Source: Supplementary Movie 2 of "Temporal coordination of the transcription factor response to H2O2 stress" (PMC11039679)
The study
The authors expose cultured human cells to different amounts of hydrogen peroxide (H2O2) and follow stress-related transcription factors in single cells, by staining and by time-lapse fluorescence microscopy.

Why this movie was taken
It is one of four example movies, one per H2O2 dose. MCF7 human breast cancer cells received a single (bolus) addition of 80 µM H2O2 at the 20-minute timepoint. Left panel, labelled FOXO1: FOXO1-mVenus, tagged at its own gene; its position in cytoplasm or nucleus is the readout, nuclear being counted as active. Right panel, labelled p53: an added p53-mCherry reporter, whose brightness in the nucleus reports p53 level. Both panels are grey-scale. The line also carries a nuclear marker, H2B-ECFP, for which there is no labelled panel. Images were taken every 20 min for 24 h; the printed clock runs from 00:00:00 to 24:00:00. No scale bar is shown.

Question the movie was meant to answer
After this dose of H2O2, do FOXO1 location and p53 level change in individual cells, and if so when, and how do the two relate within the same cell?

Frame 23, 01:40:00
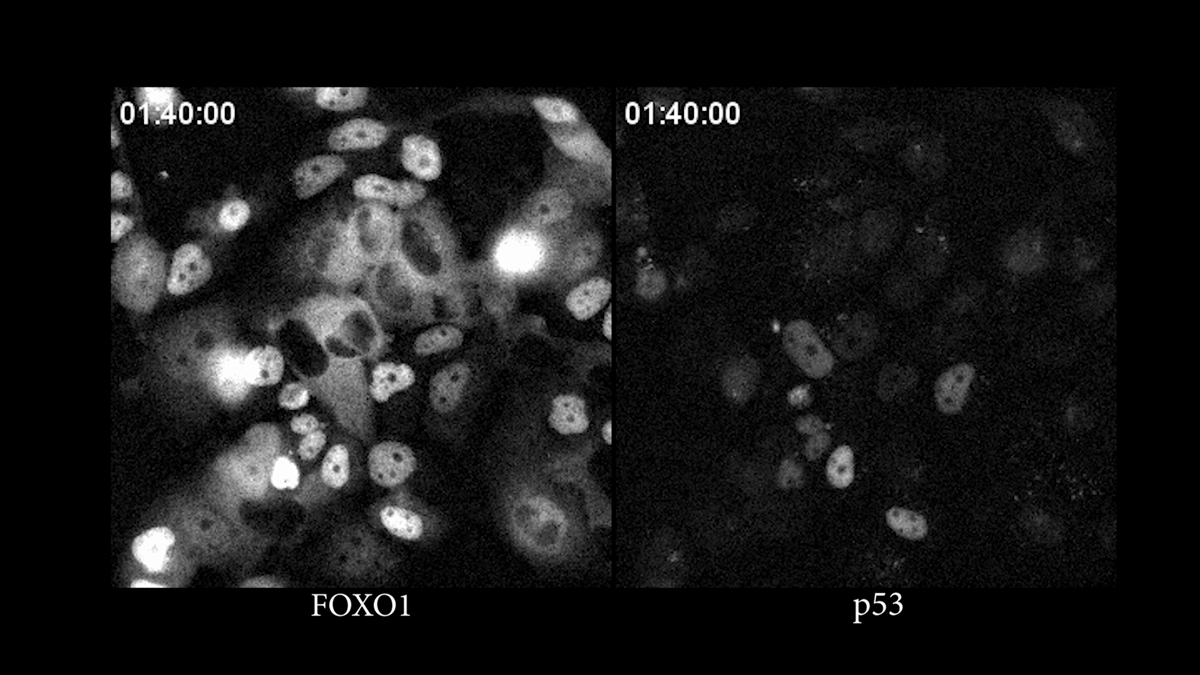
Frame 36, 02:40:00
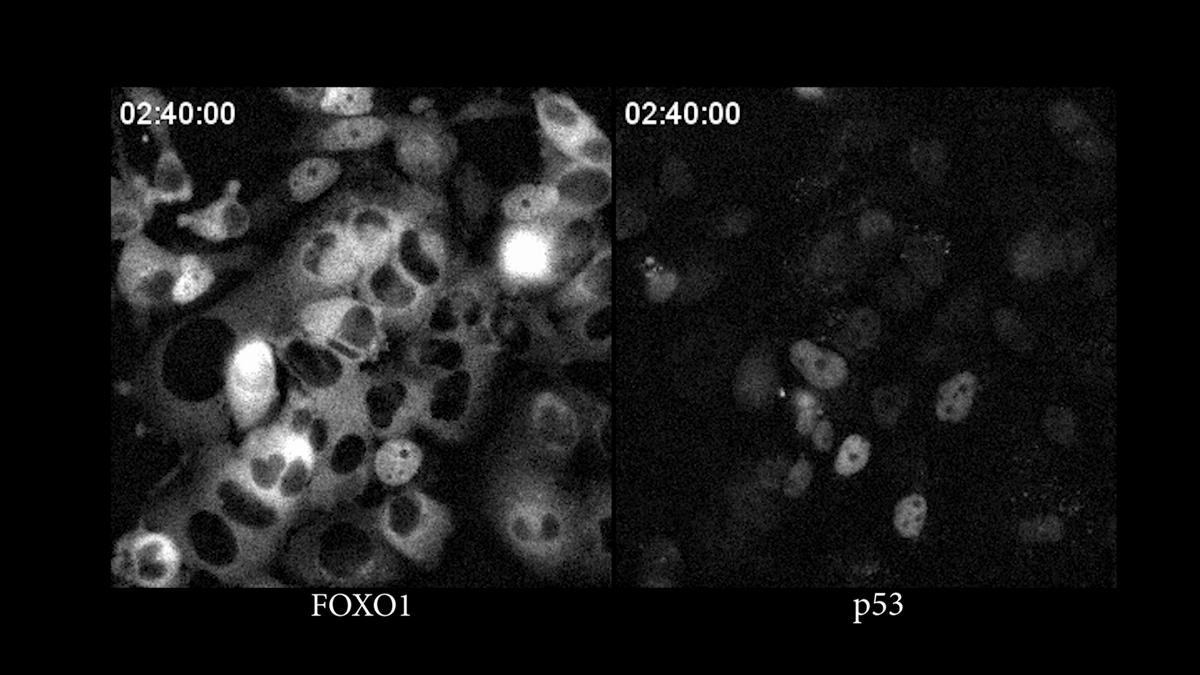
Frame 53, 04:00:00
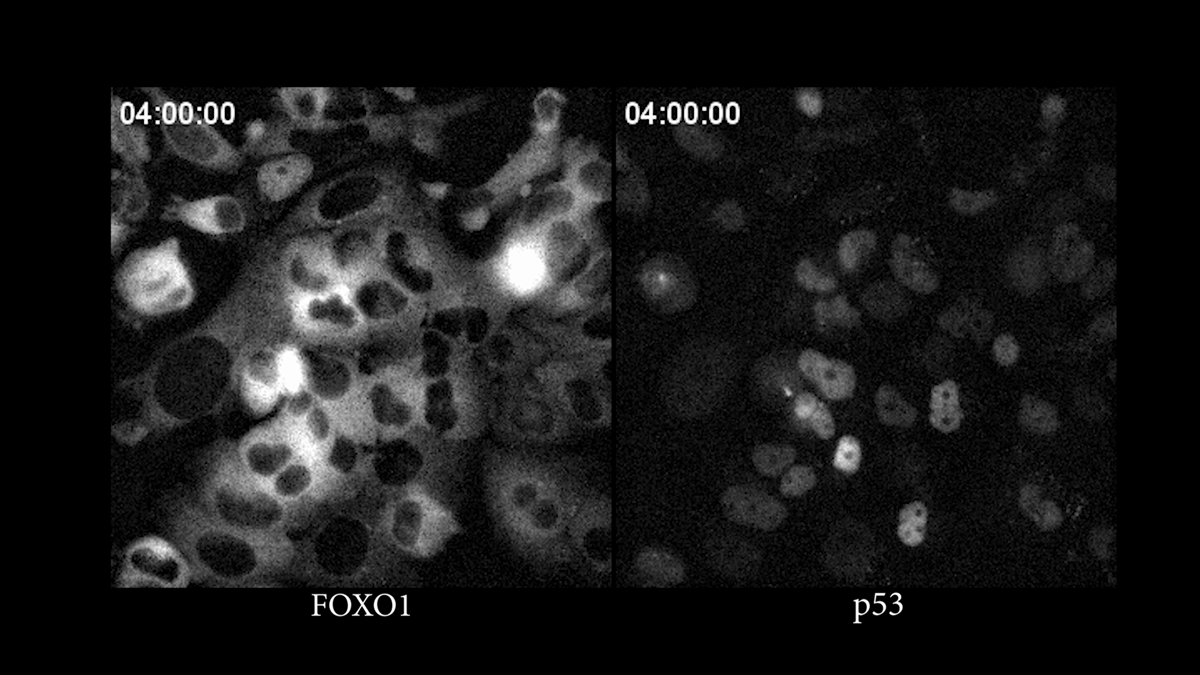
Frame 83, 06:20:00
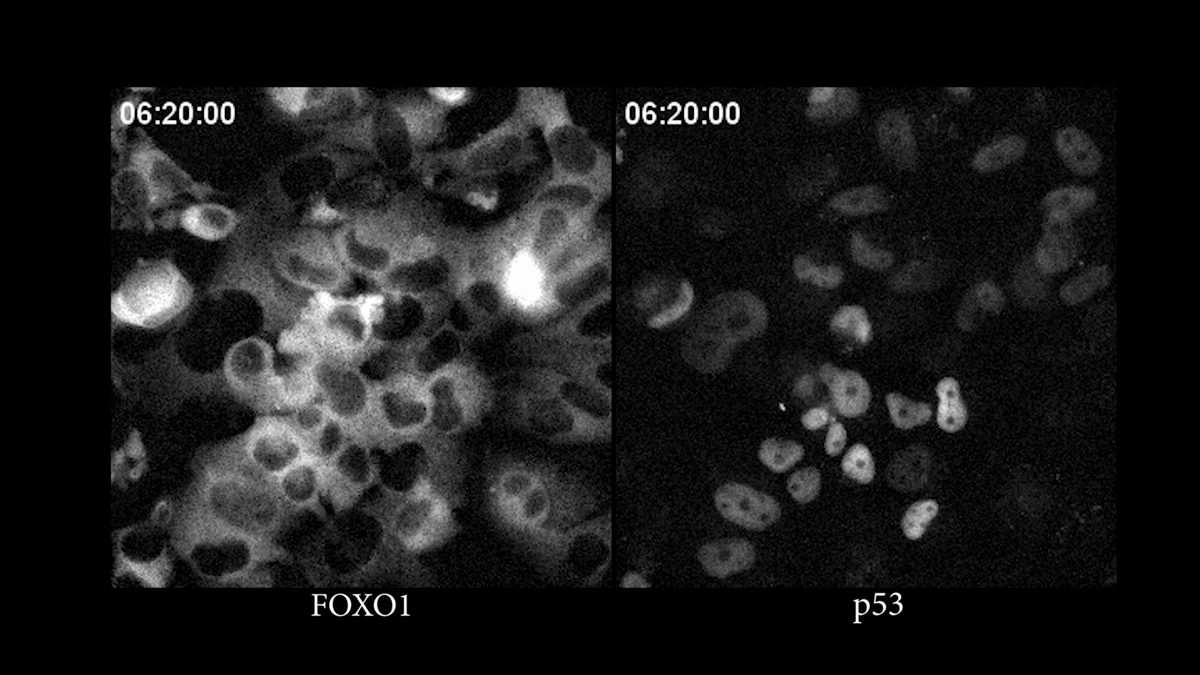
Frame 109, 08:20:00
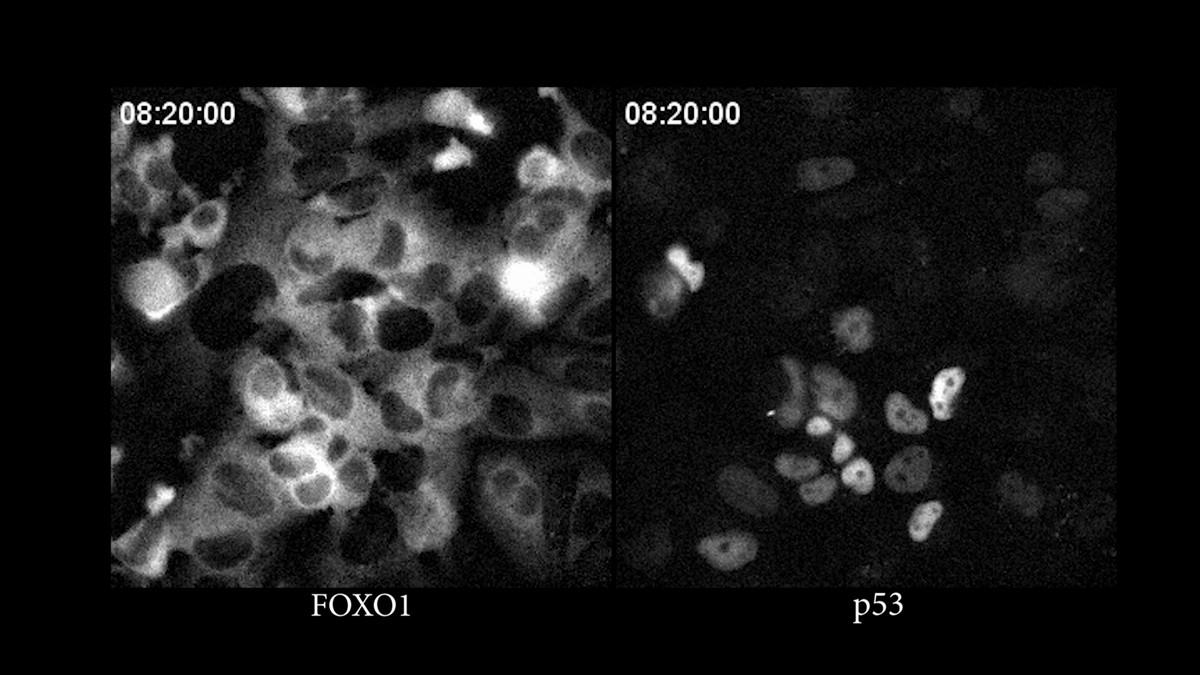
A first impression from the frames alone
The p53 rise seems timed from FOXO1 exit, not from peroxide addition. Seen: FOXO1 leaves these nuclei at about 02:00, between 03:20 and 03:40, and between 05:00 and 05:20. p53 becomes detectable at about 04:00, 05:20 and 06:40. The lag after exit is roughly 1.3-2 h in all three, while the lag after peroxide runs from about 3.7 to over 6 h. Inference: p53 accumulation may start only once each cell leaves its oxidised state, with FOXO1 exit marking that moment, for example through peroxiredoxin reduction or recovery of translation. FOXO1 need not be the cause, because cells that never clearly admit it raise p53 early. Three cells read by eye at 20-min steps is weak evidence.

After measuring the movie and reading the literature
P53 rises about an hour after FOXO1 leaves
After a strong peroxide dose, in all 25 nuclei tracked at two doses p53 began to build up only after the protein FOXO1 had left the nucleus, typically about an hour later, which the authors already report and plot.

When MCF7 cells receive a high dose of peroxide, FOXO1 moves into the nucleus of many cells and later leaves. The first reader proposed that p53 starts to rise from that departure, not from peroxide addition. The pixels agree, but the paper already says so.

What cannot be tested comes first. These movies hold no redox signal, no FOXO1 manipulation and no measure of protein synthesis, so they show timing and not cause.

In the three named nuclei, FOXO1 is excluded from 02:00, 03:40 and 05:20, and fitted p53 onset comes 1.1-1.25 h later in 3 of 3. Tracking more cells gives onset after exit in 11 of 11 at 80 µM (lag 0.91 ± 0.41 h) and 14 of 14 at 100 µM (lag 1.30 ± 0.53 h with automatic exit scoring). Slopes are near one. Because onset must follow exit, plain correlations flatter the claim; shuffles that keep the order give p=0.017 and p=0.008, and 0.0001 pooled. At 100 µM p53 is flat while FOXO1 is nuclear and climbs most steeply 1.7-3 h after exit.

Several results count against a simple clock. The 80 µM relation is borderline without its two late cells (p=0.052). At 100 µM, dropping the three earliest cells leaves rho=0.60, p=0.052, though the shuffle gives p=0.024. A fixed brightness cut removes the relation, so 'detectable' by eye is a biased onset. Lags run from 0.2 to 2.2 h. At 300 µM, 10 of 19 nuclei that keep FOXO1 still gain signal in the p53 panel; in 9 of these the surroundings brighten too, and in the four viewed the change comes with sudden nuclear shrinkage, which looks like dying, not nuclear p53. The claim is therefore limited to cells that admit and release FOXO1 at 80-100 µM.

The evidence fits a shared inhibited state that ends in each cell at its own time, with FOXO1 exit as marker. Two cells that never clearly admit FOXO1 raise p53 early, and in the paper peroxiredoxin and sulfiredoxin changes move both factors in opposite directions. The link to p53 is unknown, as the authors say. Recovery of translation is untested.

The paper states that p53 'began accumulating ~1 h after FOXO1 exited the nucleus', cites this movie, and plots it in Fig. 2b-f and, for MCF10A, Supp. Fig. 2. My addition is only a per-cell slope and an order-keeping test.

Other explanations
1. p53 is timed from addition, and the three cells agree by accident. For: the 80 µM result is borderline without its two late cells. Against: 100 µM repeat, 14 of 14, and pooled shuffle p=0.0001. About 4%.
2. Detection threshold or cell size. For: the fixed cut removes the relation. Against: stick fit and 25% of own rise both keep it at both doses. About 5% as whole cause; real as a bias on the lag read by eye. Cell size was not measured.
3. Nuclear FOXO1 itself blocks p53. For: p53 flat while FOXO1 is nuclear; under glucose oxidase the p53 gain falls to zero as FOXO1 enters (Fig. 3f). Against: NRF2 and JUN are also held down, which points to a broader state. No decisive test seen. About 15%.
4. Recovery of protein synthesis sets onset. For: H2O2 suppresses translation and NRF2 synthesis (PMC10525356); the p53 reporter uses a ubiquitin promoter, so control after transcription is likely. Untested here. About 20%, not exclusive of the best explanation.
5. Bleed-through of mVenus into the p53 panel. Against: at 80-100 µM p53 rises after FOXO1 leaves the nucleus. About 1% there; at 300 µM haze from dying cells does affect the red panel.

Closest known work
PMC11039679 (source, opened): the same finding, cell line and reporter, with far more cells and an exit-aligned plot. Left as new: only a per-cell slope (about 1.2 at each dose) and an order-keeping shuffle test on 25 cells. PMC10187433 (preprint, opened at passages): same '~1 hour after FOXO1 exited', and says repair of PRDX1 hyperoxidation shuts off FOXO1 and restores p53. PMC10525356 (opened at passages): H2O2 lowers NRF2 protein by blocking translation; in the passages read, no p53-FOXO1 timing. PMC9724178 (abstract only): p53 and MAPK in single cells under oxidative stress. PMC5376668 (abstract only): yeast peroxiredoxin and Msn2 timing.

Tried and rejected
Fixed brightness threshold for p53 onset: several nuclei start above it. Nuclear/ring FOXO1 ratio: ring hits neighbours or empty space, so exit was read from strips and, at 100 µM, re-scored automatically. Plain correlation: inflated by order, replaced by the constrained shuffle. Two hand-picked 'flat' 300 µM nuclei: replaced by a census of 19, which overturned one of them. Left out of the fits: nuclei with high starting p53, bright rounded cells, a nucleus overrun by a bright cell. Tracks were placed by hand by a reader who could see both channels; onset was fitted, but not blind.

